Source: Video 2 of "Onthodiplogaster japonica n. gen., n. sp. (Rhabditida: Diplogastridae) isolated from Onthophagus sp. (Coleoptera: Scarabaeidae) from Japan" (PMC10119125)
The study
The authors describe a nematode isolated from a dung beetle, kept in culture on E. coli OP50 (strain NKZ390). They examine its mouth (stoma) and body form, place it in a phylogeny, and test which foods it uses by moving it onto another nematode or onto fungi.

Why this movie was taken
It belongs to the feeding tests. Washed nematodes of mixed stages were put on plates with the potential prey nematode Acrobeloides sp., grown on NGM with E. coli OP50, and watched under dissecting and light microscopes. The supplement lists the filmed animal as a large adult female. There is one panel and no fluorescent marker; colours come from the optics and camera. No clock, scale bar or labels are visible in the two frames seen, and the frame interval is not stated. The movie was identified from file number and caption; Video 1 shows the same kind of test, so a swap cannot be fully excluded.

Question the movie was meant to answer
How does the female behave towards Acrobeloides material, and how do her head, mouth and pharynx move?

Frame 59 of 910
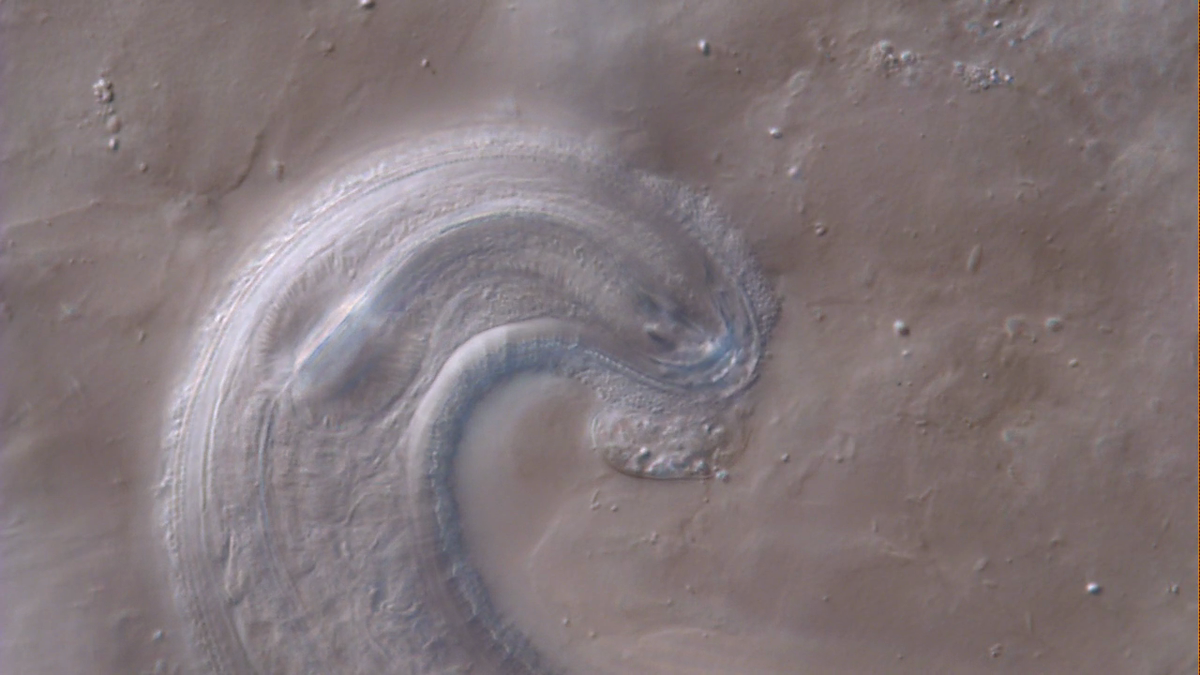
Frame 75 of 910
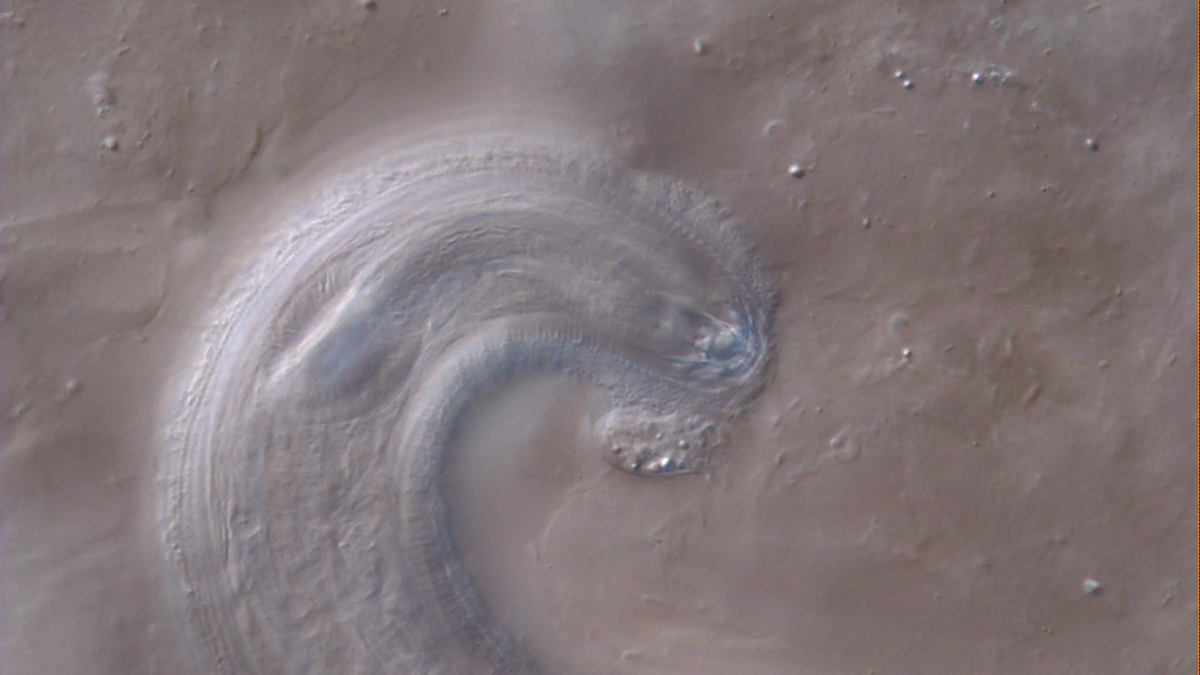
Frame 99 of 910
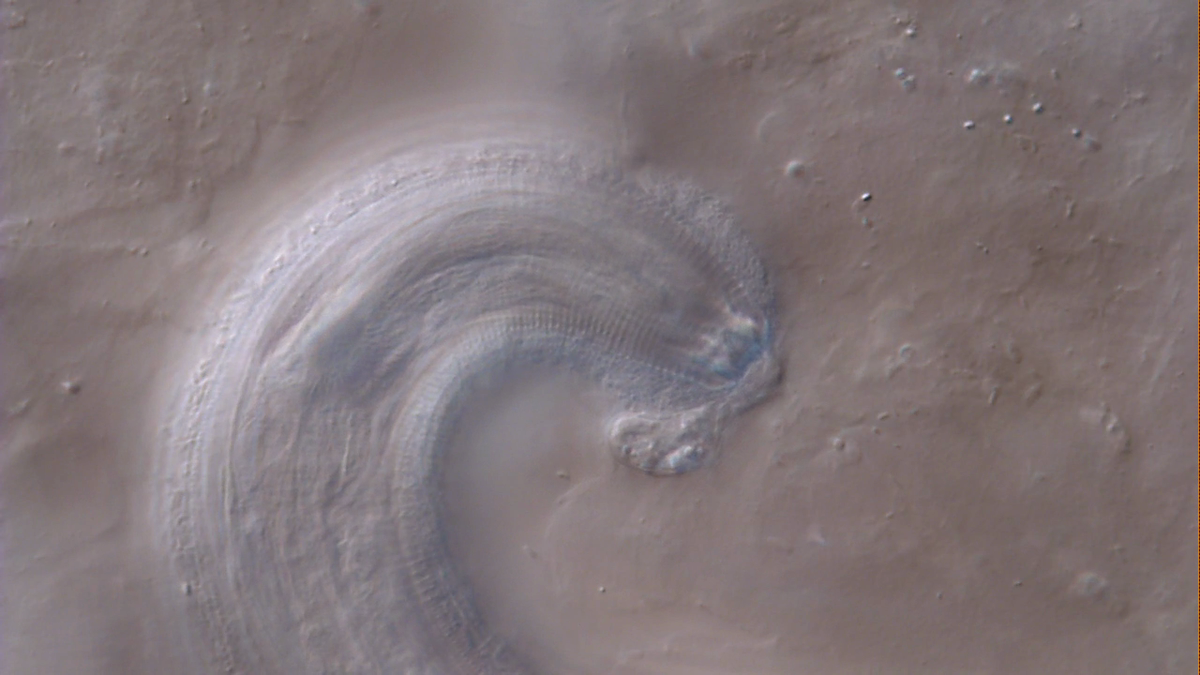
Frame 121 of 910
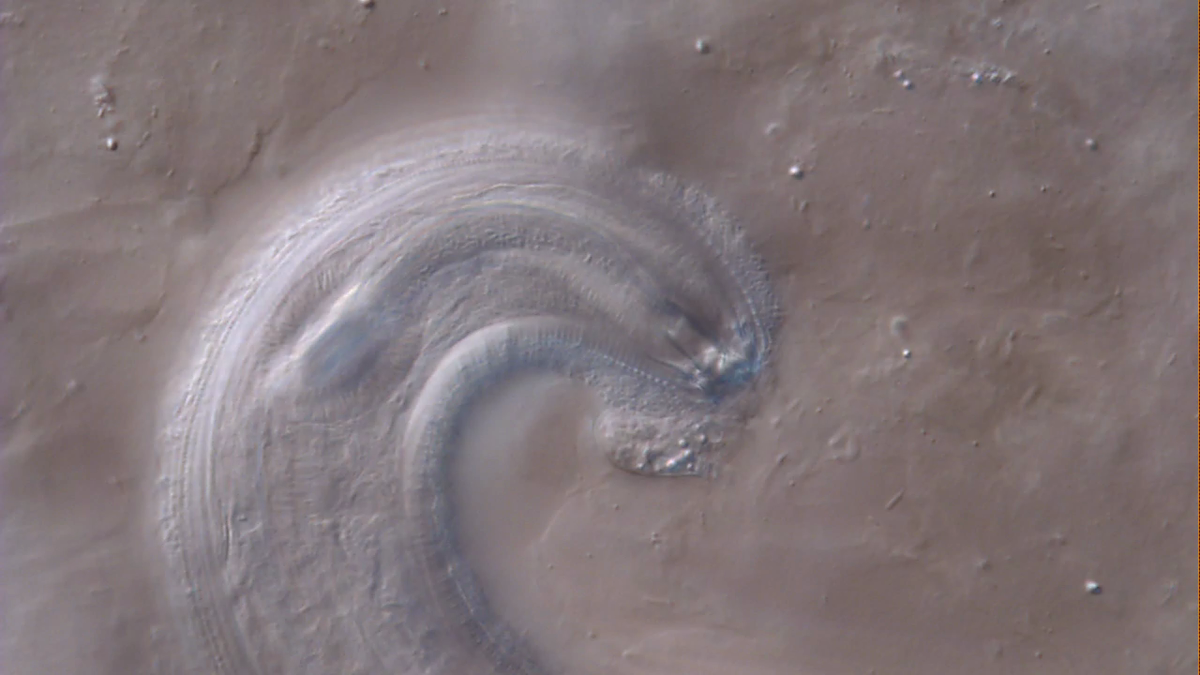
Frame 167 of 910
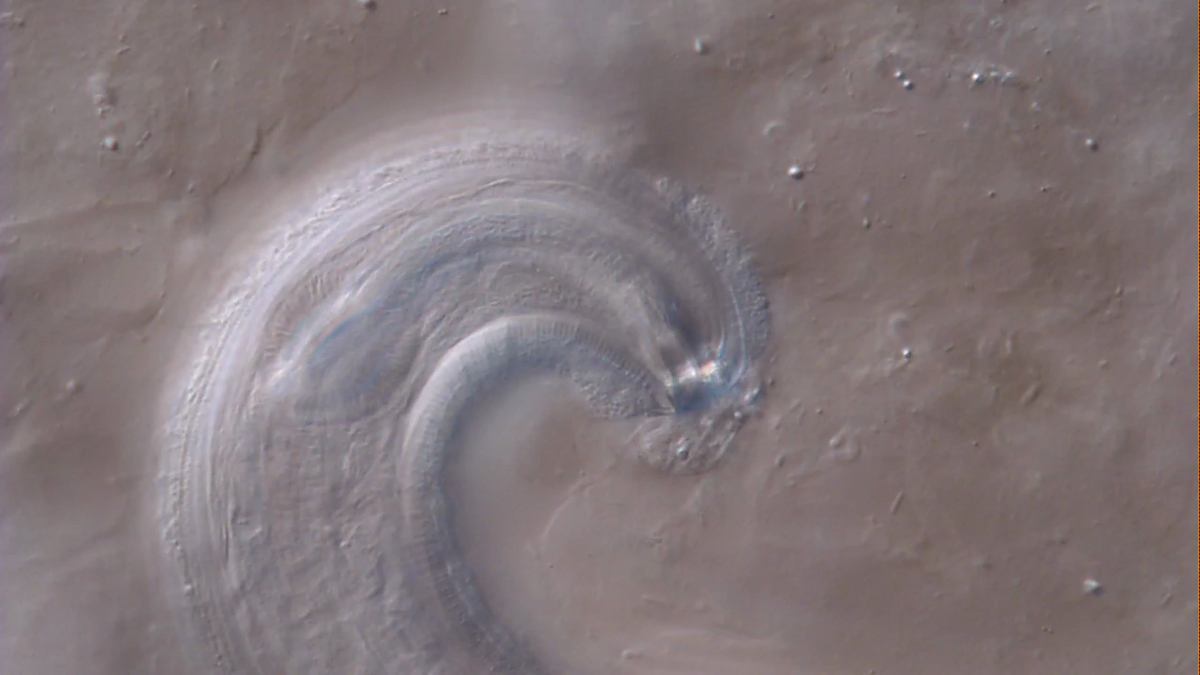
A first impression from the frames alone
Stoma slides toward the lips with each closely followed pump. In the first stroke and in the late deep-focus strokes (850, 864, 898), the refractile stoma base advances by about a fifth of the bulb's length as the bulb lining parts, then returns as it closes. Intermediate strokes show the stoma drawing into a compact pair in the same phase. The notes cite a similar forward push in Neodiplogaster, whereas obvious protraction is not typical of predatory Pristionchus. Every pump could therefore also press or scrape the food. Whether the corpus pushes the stoma or separate muscles move it is not resolved.

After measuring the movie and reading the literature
Worm's mouth base pushes forward as it sucks
In one predatory worm feeding on another nematode, the base of the mouth slid toward the lips in most clear throat openings, and in the four openings measured closely the front of the throat lengthened; much the same was already described in a related worm.

No fixed-focus lateral recording, no-food control or measurable fungal control was available, so cause and function remain untested.

A diplogastrid female feeding on nematode prey sucks by opening her muscular anterior pharynx. The reader saw the base of the mouth move toward the lips at the same time. That is real. In 4 of 4 closely measured strokes the base advances 17-24 px and returns; in the first the lip patch moves 2-3 px and the body wall about 1 px. Over the whole movie, stoma position follows bulb opening with r = 0.61, against at most 0.23 in 2,000 shifted controls and -0.08 for body wall; kymographs agree. But 'each' is too strong: only 25 of 34 strong openings reach the 8.6 px that random times give as a median, and 9 do not, mostly short, softly focused strokes.

The reader left open what moves the stoma. Flow in the same 4 strokes shows forward motion at the stoma, none in mid-corpus and backward motion at the isthmus. Path length ahead of the bulb rises by a median 21-27 px of 334-345 px in 4 of 4 openings and falls 18-20 px in 3 of 3 closings; quiet windows change by at most 2.4 px. Individual lines vary widely, 7.8 to 31.8 px, and flow beside the lumen is unreliable. Video 1 repeats the pattern in about 5 of 6 cycles by eye, although correlation vanishes at its most anterior points. Lengthening is therefore seen; that radial muscle shortening causes it is inferred, and a protractor muscle is not excluded.

Whether strokes press or scrape food is unresolved. Prey fragments deform in phase, but suction would do the same.

This is largely known. The source says stoma and pharynx coordination resembles Neodiplogaster and Mononchoides and shows an everted stoma in Fig. 8b; Fig. 5 shows static stomas and the supplement text returned holds no motion data. The Neodiplogaster paper reports protraction with simultaneous opening of the anterior pharynx, by extension of the procorpus in its figure legend, in contrast to predatory Pristionchus. Pristionchus couples tooth and pump one to one. What is left as new is measurement: size, timing and two-way lengthening in one more genus, from two films. It is an ordinary but sound confirmation.

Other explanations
1. Separate protractor muscles pull the stoma forward. Needed test, not possible here: muscle imaging or ablation. For: a pull would also stretch the procorpus. Against: it does not naturally predict the isthmus end moving back in 4 of 4 strokes. About 15%; a mixture is not excluded.
2. Focus, drift or whole-head movement. Test run: body wall moves about 1 px, lips 2-3 px in the first stroke, while the stoma moves 17-24 px; lips in late strokes could not be tracked. About 3%.
3. Unbending of the curved pharynx. Test run: path length changes, not only end position. About 2%.
Function, that a stroke presses or scrapes food: the prey fragment rounds and shifts by roughly 14 px in the first stroke (prey tracking unreliable, minimum match 0.28) and deforms at 507-517 and 543-551. Suction predicts the same. No tooth is seen touching prey. Untested.

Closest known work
Nearest: PMC4873264, Neodiplogaster acaloleptae (opened). Same: stomatal elements protract while the anterior pharynx opens simultaneously and retract as it closes; Fig. 3 legend says 'the stoma is protracted by extension of the procorpus'; eurystomatous Pristionchus is said to show no obvious protraction. Its discussion also says the typical Tylopharynx extension of the procorpal tube was not observed in Neodiplogaster, in tension with the legend. Differs: another genus, descriptive, no distances in the passages read. Left as new: the size (17-24 px, 6-8% lengthening), timing, and rearward movement of the isthmus end in this genus.
PMC5677172, Pristionchus pacificus (opened): pumping and tooth movement are strictly 1:1; differs in being tooth closure, not stoma sliding.
Searches 26-29, 32-35 and 39 gave nothing closer; Furst von Lieven's work was not available to open.

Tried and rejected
Late-stroke lip tracking jumped 15-19 px in single frames, so only the first-stroke lip value is used; bulb-valve template tracking failed as the lumen opened. First optical-flow run gave no output and was rerun smaller. Bulb peaks near 69, 87, 109, 565 and 765 come from refocus or baseline change and are not trusted. The 32-of-34 count at 4 px was dropped as the main evidence because the random-time median is 8.6 px. Focus drift and unbending were rejected as main causes. Fungal movies not measured.

